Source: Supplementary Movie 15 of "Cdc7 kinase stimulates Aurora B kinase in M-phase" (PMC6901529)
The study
The authors ask whether Cdc7, a kinase known for starting DNA replication, also has a role in mitosis and in the spindle assembly checkpoint. They use cultured human cells in which Cdc7 can be inhibited by drugs or rapidly degraded.

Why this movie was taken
It shows HCT116 cells (human colon cancer line) of AID-mClover-Cdc7 clone #2, whose Cdc7 carries a degron tag and is destroyed when auxin is added. Here no auxin is given, so Cdc7 is kept; the companion movie adds auxin. Cells were released from a thymidine block and, 7.5 h later, treated with 30 ng/ml nocodazole, which disrupts microtubules. Single panel, grey-scale transmitted-light-type image (the mode is not stated; no fluorescent colour is seen), on an Olympus LCV110 time-lapse microscope. The printed clock, read as h:min:s, runs from 00:00:00 to 06:24:35 over 40 frames, about 10 min apart. Whether clock zero is the moment of drug addition is not stated. No scale bar.

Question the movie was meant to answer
How long do cells spend in M-phase in nocodazole when Cdc7 is present, judged from cell rounding to separation of daughter cells or chromosome decondensation?

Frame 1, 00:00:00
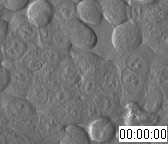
These HCT116 colon carcinoma cells form a crowded epithelial sheet, and most are still in interphase: they lie flat against their neighbours, with intact nuclei and distinct nucleoli showing through the thin cytoplasm. Their release from thymidine lets them finish S phase roughly together, so many are probably in G2 and approaching mitosis. On entry, Cdk1 activity normally disassembles nucleoli and the nuclear envelope, while focal adhesions loosen and cortical actomyosin tension plus osmotic pressure round the cell up (PMC7423972). Nocodazole then keeps microtubules from attaching properly to kinetochores; unattached kinetochores generate the checkpoint complex that restrains APC/C-Cdc20, protecting cyclin B and securin and holding the cell in M-phase. With no auxin, Cdc7 remains, so this movie sets the control duration of that arrest.

A few cells already stand tall. One near the lower edge is round and contains a ridge-like bar, probably condensed chromosomes, perhaps a metaphase plate, which would suggest that its spindle was not fully disrupted. Another is rounded but keeps a thin tether to the sheet. Several domed cells without visible nucleoli may be entering mitosis, but height alone cannot prove it. Cells already round have an unknown entry time, so only those that round up later can be timed in full. The rough, lobed body nearby is blebbing strongly; it could be a dying cell or one just leaving mitosis.

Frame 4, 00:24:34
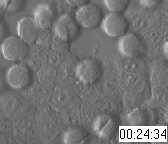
A wave of cells is entering M-phase, as expected of a population synchronised by thymidine release. The central cell, spread and angular at first, pulls into a teardrop by about 5 min and is round by about 14 min. Two cells toward the left of the sheet round up over a similar period, and their neighbour follows by 24 min. The cells bordering the gap also retract into spheres, exposing more substrate. Such quick rounding is probably driven by adhesion loss and cortical tension, which do not need intact microtubules. These newly rounded cells give usable start times for measuring the arrest. Flat neighbours keep their nucleoli, so they remain in interphase.

The round cell near the lower edge now has a sharp cleft across it, where I suggested a metaphase plate. It may be dividing, perhaps because its spindle satisfied the checkpoint before nocodazole acted fully or despite this low dose. Two separated daughters are not yet visible, so a fold or edge-on chromosome plate remains possible.

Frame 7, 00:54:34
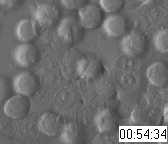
The synchronised population keeps feeding cells into M-phase, while the cells already rounded show no clear exit. Near the right edge, a spread cell domes by about 34 min and is spherical by 44 min. Another rounds near the bottom of the sheet over the same interval, and a third at the left margin draws in its broad edge at 44 min to become compact by 54 min. Rounding thus takes roughly 10-20 min per cell, and each gives a fresh start time.

The three cells along the left margin stay single and round, consistent with unattached kinetochores keeping APC/C-Cdc20 restrained, though half an hour is too short to tell arrest from a normal mitosis. The central cell keeps fibres anchoring it to the substrate, probably retraction fibres that would guide respreading.

The blebbing body at the lower right settles into low, rough cytoplasm with nucleolus-like spots between 34 and 54 min. It was therefore probably not dying but respreading, perhaps after leaving a mitosis that began before the recording; I cannot tell whether it made one cell or two. The cleft cell near the lower edge now looks like one rounded body with a small central pit, which weakens my suggestion that it was dividing.

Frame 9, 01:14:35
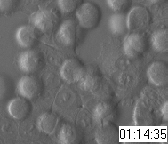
Cells keep entering M-phase and none of those I can follow has left it. The flat cell beside the central one domes by 01:04 and is round by 01:14, and a spread cell with a nucleolus near the upper right pulls in its edges and becomes a sphere over the same interval. Its rounded neighbour now looks blurred, probably because it has been lifted out of focus in the crowding rather than because it died. Another cell swells up at the lower edge.

The left-margin cells that rounded early have now stayed single for about 50 min or more. That is around the length of an unperturbed mitosis in many human lines, so arrest by the spindle checkpoint is becoming more plausible but is not proven. One of them shows a straight internal boundary, perhaps chromosomes seen edge-on or a fold, without daughters.

A rough-surfaced cell at the lower right has bulged; it could be rounding or blebbing. The flat cell below the centre still keeps its nucleolus, so synchrony is incomplete.

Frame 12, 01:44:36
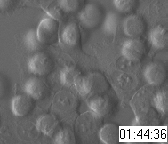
The spindle checkpoint is probably holding the early entrants in M-phase: the cells I can follow along the left margin and the central cell are still single and round some 80-90 min after the first of them rounded, with no clear daughters or respreading. That outlasts many unperturbed mitoses, though only the eventual exit will give the arrest length.

Entry continues. By 01:44 a smooth sphere with taut fibres, probably retraction fibres, lies at the upper left, where a ruffled round body sat until 01:34. The ruffled body was already round when the recording began, so the sphere is probably a different cell, a flat one that lay beneath and has now rounded. The uppermost left-margin cell beside it blurs at the same moment, as expected if the new sphere pushes its weakly attached neighbours up. Rounding cells in other epithelia do use actomyosin tension and hydrostatic pressure against confinement (PMC4696517). The swelling cell at the lower edge has also become a sphere.

The left-margin spheres shift toward the sheet, and flat interphase cells extend thin lamellae into the central gap, so cells outside M-phase still spread and perhaps tug on the weakly attached round ones. The rough cell at the lower right now looks flatter and smoother, which weakens my suggestion that it was rounding. The nucleolus-bearing cell below the centre remains in interphase.

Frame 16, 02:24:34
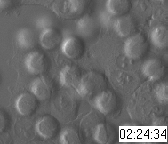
The checkpoint arrest is probably being maintained while late arrivals still join it. Beside the sphere at the upper left, a broad cell with straight, anchored borders draws in: one edge is straight until about 02:04, the cell is oval by 02:14 and a sphere by 02:24. The round body at this spot had already rounded in the first wave, so this is probably not its slow completion. A flat cell beneath it, whose borders were the taut fibre on one side and the dark straight edge on the other, is more likely to have entered M-phase and lifted the older cell out of focus. On that reading it rounded in about 20-30 min, close to the others.

The left-margin cells are still single, so the earliest have now spent about two hours rounded without clear division or respreading. This strengthens the case for sustained APC/C-Cdc20 inhibition with Cdc7 present. A crease on a round cell near the lower left is gone by 02:14, so it was probably a surface fold rather than cleavage. The sphere at the lower edge shows a straight internal ridge, perhaps edge-on chromosomes, but no daughters.

The rough cell at the lower right spreads further, confirming that it was not rounding. Flat cells with nucleoli remain in interphase.

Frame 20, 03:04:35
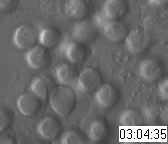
The population now shows both ends of M-phase: a late entrant and the first likely exit among the cells I had seen held round. The flat cell below the centre, which I had followed as interphase, finally commits to mitosis. Its nucleolus is visible at 02:34 and gone by 02:44, then its edges draw in, leaving a teardrop with one pointed attachment by 03:04. Nucleolar loss before rounding fits rising Cdk1 activity shutting down rRNA transcription before adhesions are fully released, and gives a well-defined start time.

Near the right edge, a round cell turns rough and lobed at 02:44, then lies broad and flat by 02:54. It had been round since it came into view at the edge by about 00:24, so it spent at least 2 h 20 min rounded. Blebbing and respreading suggest falling Cdk1 activity and returning adhesion. I see no two daughters, so slippage or failed cytokinesis is possible, as is division hidden at the frame edge. Its round neighbour grows surface blebs by 02:54 and may be following.

The left-margin cells remain round and single, so arrest length probably varies between cells. The flat cells with several nucleoli stay in interphase.

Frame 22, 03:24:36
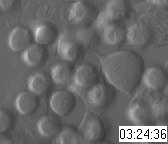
A large flat cell, one of those with several nucleoli that I had as interphase, now enters M-phase. Its nucleoli are still visible but fainter at 03:14, as its border starts to withdraw; by 03:24 they are gone, and the cell is a broad smooth dome with pointed attachments, baring substrate around it. This probably reflects Cdk1 rising sharply, with nucleolar disassembly overlapping the loss of adhesion. Its nucleoli sat in two groups with no cell border seen between them, and it is far larger than the other rounding cells, so it may be binucleate or polyploid, though it has not finished rounding, which exaggerates its area.

The late entrant below the centre turns from teardrop to near-sphere, completing its rounding. The left-margin cells stay single and round, now about three hours after the earliest rounded, consistent with continued checkpoint arrest with Cdc7 present. A line across a round cell near the right edge is gone by 03:24 with no daughters. It ran on into the border of the flat cell beside it, so it was probably that neighbour's edge, not a cleavage furrow.

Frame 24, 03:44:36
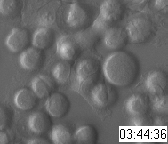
Two spread cells complete their entry into M-phase, so some cells still reach mitosis more than three hours into the recording. The very large cell releases its pointed attachments and is round by 03:34, then a slightly tighter sphere at 03:44. It is about one and a half times as wide as cells that have been round for hours, but those are smaller than fresh entrants. The fairer comparison is the late entrant below the centre, also newly round: the large cell is about 1.3 times as wide, or a little over twice the volume if both are spheres. That is about what a binucleate or tetraploid cell should have, which strengthens my guess, though its DNA content is not shown. At the lower edge, another cell peels off its taut border, becoming a teardrop by 03:34 and nearly round by 03:44.

The early left-margin cells remain single and round, consistent with continued checkpoint arrest. The uppermost grows a small surface bump, probably a cortical bleb, which alone does not indicate exit. A rough, lobed cell at the upper right broadens, perhaps beginning to respread, but I see no daughters or re-formed nucleus to confirm exit.

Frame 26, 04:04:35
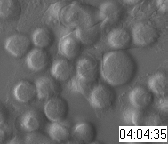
Cells probably keep leaving and entering M-phase while most of the arrest persists. A round cell near the lower left turns rough, and by 04:04 it has a central mound within a flatter skirt, as would fit falling Cdk1 activity and renewed adhesion. I see no paired daughters or clear re-formed nucleus, so slippage is only a guess.

At the top of the sheet, the tall dome vanishes by 04:04 and a low, wide cell lies there. This is probably not an exit: a round body had been resting on a flat cell whose border and nucleolus-like bar showed beside it earlier. The round body more likely slid off and uncovered the flat interphase cell, though flattening cannot be excluded. Just below, a dome with taut edges bulges by 04:04. It could be a late entrant, but a blurred body that has been round since the recording began had hung at that spot, so it may be that older mitotic cell coming back into view.

The uppermost left-margin cell loses its bump by 03:54, so that bleb was transient. It and its two nearest neighbours stay single, consistent with a checkpoint hold. The very large cell also remains single, despite one flattened side. The rough upper-right cell stays compact, which weakens my suggestion that it was respreading.

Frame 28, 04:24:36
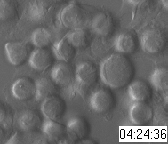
Most round cells hold, while one or two may be leaving M-phase. The dome just below the top of the sheet loses its taut edges and is a compact, round body by 04:24. Its neighbour to the right also clears a taut fibre and drifts into the sheet as a sphere, but it was already round at the upper edge by 01:54, so this is movement of a long-arrested cell, not a new entry. Near the lower right, a sharp sphere emerges between 04:04 and 04:24; it may be newly rounded, but it came from an obscured area, so its entry time is unknown.

The lower-left candidate flattens further: its central mound fades and its body broadens, without paired daughters. This strengthens the case for slippage or another undivided exit, though no clear nucleus confirms it.

The uppermost left-margin cell is pointed by 04:14 and wedge-shaped by 04:24. It may be re-adhering as Cdk1 falls, or simply be pulled by an attachment, so I would not yet count this as exit. Its two neighbours and the very large cell remain single and rounded, consistent with continued checkpoint arrest.

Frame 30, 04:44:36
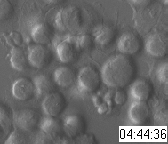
Two long-arrested cells now lose their round shape violently. The round cell just below the very large one stays smooth until 04:34, then by 04:44 has broken into a cluster of small, unequal lobes. I can follow it back to the round cell near the lower edge that carried the chromosome-like bar at the start, so it had been rounded for at least 4 h 40 min. The late entrant that lost its nucleolus at 02:44 is a different cell and still lies round below the centre. The cluster could be apoptotic fragmentation or extreme cortical blebbing as the cell leaves mitosis; one time point cannot separate them. In other cells, prolonged arrest depletes Mcl-1, which lowers the barrier to apoptosis (PMC6120658), and caspases can activate ROCK1 to drive blebbing; neither is shown here.

The uppermost left-margin cell sprouts a pointed protrusion by 04:34, then becomes a narrow body with surface blebs and a lobed piece beside it. Death or an aberrant exit is possible. If it is death, it ends the arrest measurement without marking mitotic exit.

The round body below the top of the sheet roughens and loses its outline, its fate unclear. The other two left-margin cells and the very large cell remain single, consistent with continued arrest.

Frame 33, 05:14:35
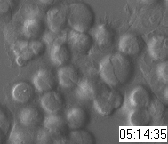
Mitotic exit without clean division now looks likelier than death for some arrested cells. The cluster below the very large cell is still broken up at 04:54 but has drawn together into one lobed, spreading body by 05:04, and remains so at 05:14. Apoptotic bodies rarely re-merge, so this was probably violent cortical blebbing or failed, multi-lobed cytokinesis during slippage. The round cell just above also roughens at 04:54 and flattens, so it may be exiting too.

At the left margin, a spread, taut-edged cell appears by 04:54 and thins by 05:14, which favours re-adhesion of the uppermost cell. The sphere just below it, round since 00:14, roughens at 04:54 and is a blebbing mass by 05:04, giving an arrest of about 4 h 50 min. The sphere above it stays round, as does the smooth one lower on the margin. The lower-left candidate for exit rises again into a rounded mound, so its flattening was not lasting and its exit is doubtful.

Late entry continues: the low, broad cell at the top, which had shown a nucleus while flat, rounds into a sphere by 05:14, fitting an interphase cell now entering M-phase. The very large cell acquires a sharp cleft only at 05:14; earlier clefts proved transient, so division is unproven.

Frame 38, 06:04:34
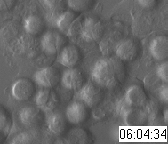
Several cells are now leaving M-phase, and the order is consistent: the cortex roughens and blebs, then the cell respreads without clear daughters. The lobed body below the very large cell flattens from 05:34 and is almost level with the substrate by 06:04, further favouring exit over apoptosis. The left-margin mass also sinks into a thin, granular sheet by 05:44, so death is unlikely to explain most of it.

To the upper right of centre, one cell blebs at 05:24 and is broad and thin by 05:54; beside it, the cell below the top sphere roughens and then extends thin edges. The late entrant below the centre, round since about 03:14, looks smaller by 06:04, with lobed pieces beside it, perhaps starting its own exit after about three hours. Falling cyclin B-Cdk1 activity probably restores adhesion, while without an organised midzone, cortical contractility yields blebs, not a stable furrow. Slippage is likely, but chromosome decondensation is not clearly resolved.

The very large cell's cleft lasts until about 05:34-05:44 and then fades without separation, while its smooth surface turns rough. The smooth left-margin sphere and others stay round, so exit remains asynchronous.

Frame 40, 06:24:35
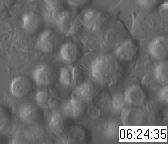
The culture is still leaving M-phase asynchronously as the recording ends. To the upper right of centre, the cell that had blebbed and thinned now spreads as a broad sheet with a taut, curved border, as expected if falling Cdk1 activity is restoring adhesion. Where the lobed body below the very large cell flattened, a small ring persists, possibly a re-formed nucleus or micronucleus, which would support slippage.

Left of centre, a cell with only a central pit at 06:04 gains a straight cleft by 06:14 and looks like two abutting bodies by 06:24. It appears to be the cell that rounded at 01:14, so it had stayed single for about five hours. It may be dividing, but earlier clefts faded and no separation follows. The round cell near the bottom ridges, then loses its circular outline, perhaps starting to exit.

The very large cell stays domed but rough. The smooth left-margin sphere, round since 00:54, is still round, so it has been held for at least 5.5 h. Cells still arrested at the end give only minimum durations. With Cdc7 present, the checkpoint probably holds many cells for hours; Cdc7's contribution can be judged only against the auxin movie.

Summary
Thymidine-released HCT116 cells retaining Cdc7 entered M-phase in nocodazole one after another. At 00:00 most were flat, with visible nucleoli. A first wave rounded by about 00:24, and others followed until about 05:14. Rounding usually took 10-20 min, and two cells lost visible nucleoli as or before they rounded, as expected of rising Cdk1 activity. Rounding probably relies on adhesion loss and cortical tension, which do not need an organised spindle. Some flat cells probably rounded beneath older spheres and lifted them out of focus, so blurred bodies need not be dying or leaving mitosis.

Many cells then stayed round and undivided for hours. The likely cause is that unattached kinetochores kept APC/C-Cdc20 inhibited and cyclin B stable, though neither was imaged. One blebbing body respread in the first hour, probably finishing an earlier mitosis. The first exit of a cell seen held round came at 02:44-02:54, with clearer ones from 04:44. Exiting cells roughened, blebbed and respread without clear daughters, which suggests slippage. At 06:24 some cells remained round.

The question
With Cdc7 present, single cells stayed rounded for roughly three to more than five hours. One left-margin cell rounded by 00:14 and blebbed at 05:04, about 4 h 50 min. Another, round by 00:54, was still round at 06:24, at least 5.5 h. A cell left of centre, round by 01:14, lasted at least 5 h before a doubtful cleft. The cell that broke into lobes at 04:44 was already round at 00:00, so at least 4 h 40 min. The right-edge exit gives at least 2 h 20 min; it is not the cell that rounded at 00:44. The 02:44 entrant perhaps began to exit near 06:00, about three hours after rounding, and the very large cell gives at least 2 h 50 min. The uppermost left-margin cell is a poor measure: it blurred from 01:44 to 02:24 and came back wider, so its identity is uncertain.

Rounding to blebbing is the usable interval, because no clear chromosome decondensation or separated daughters mark an endpoint. In the companion movie listed as nocodazole with auxin, five cells that could be followed rounded and became two bodies within about 10-30 min. That contrast fits a need for Cdc7 in sustaining the arrest. It rests on one small field per condition, without labelled chromosomes, and such tidy division could also mean that the drug acted poorly there.

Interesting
First, the cell with two nucleolar groups (01:44) rounded into one sphere about 1.3 times as wide as another newly rounded cell (03:34), a little over twice its volume. It was probably binucleate or tetraploid; I am moderately confident, since cell fusion is possible. Its extra kinetochores, or its larger cytoplasm, could alter checkpoint strength. Labelled histone and membrane, with DNA content and arrest time measured per cell, would test this.

Second, a cell broke into lobes at 04:44, then appeared to draw together and flatten by 05:14-06:04. This could be violent blebbing during slippage, not apoptosis; confidence is moderate, because neighbours could have covered debris. In RPE1 cells, losing astral microtubules and Aurora B activity together causes severe blebbing while still in mitosis (PMC12750452), so blebbing alone does not prove exit. Imaging a caspase reporter with cyclin B and labelled membrane would decide.

Third, clefts formed and faded in several cells, and one left of centre looked like two bodies at 06:24. Some may be abortive furrows, suggesting residual microtubules at this low dose, but folds, overlapping cells or a neighbour's edge are equally plausible; confidence is low. Labelled tubulin, RhoA and anillin, plus a nocodazole dose series, would test it.

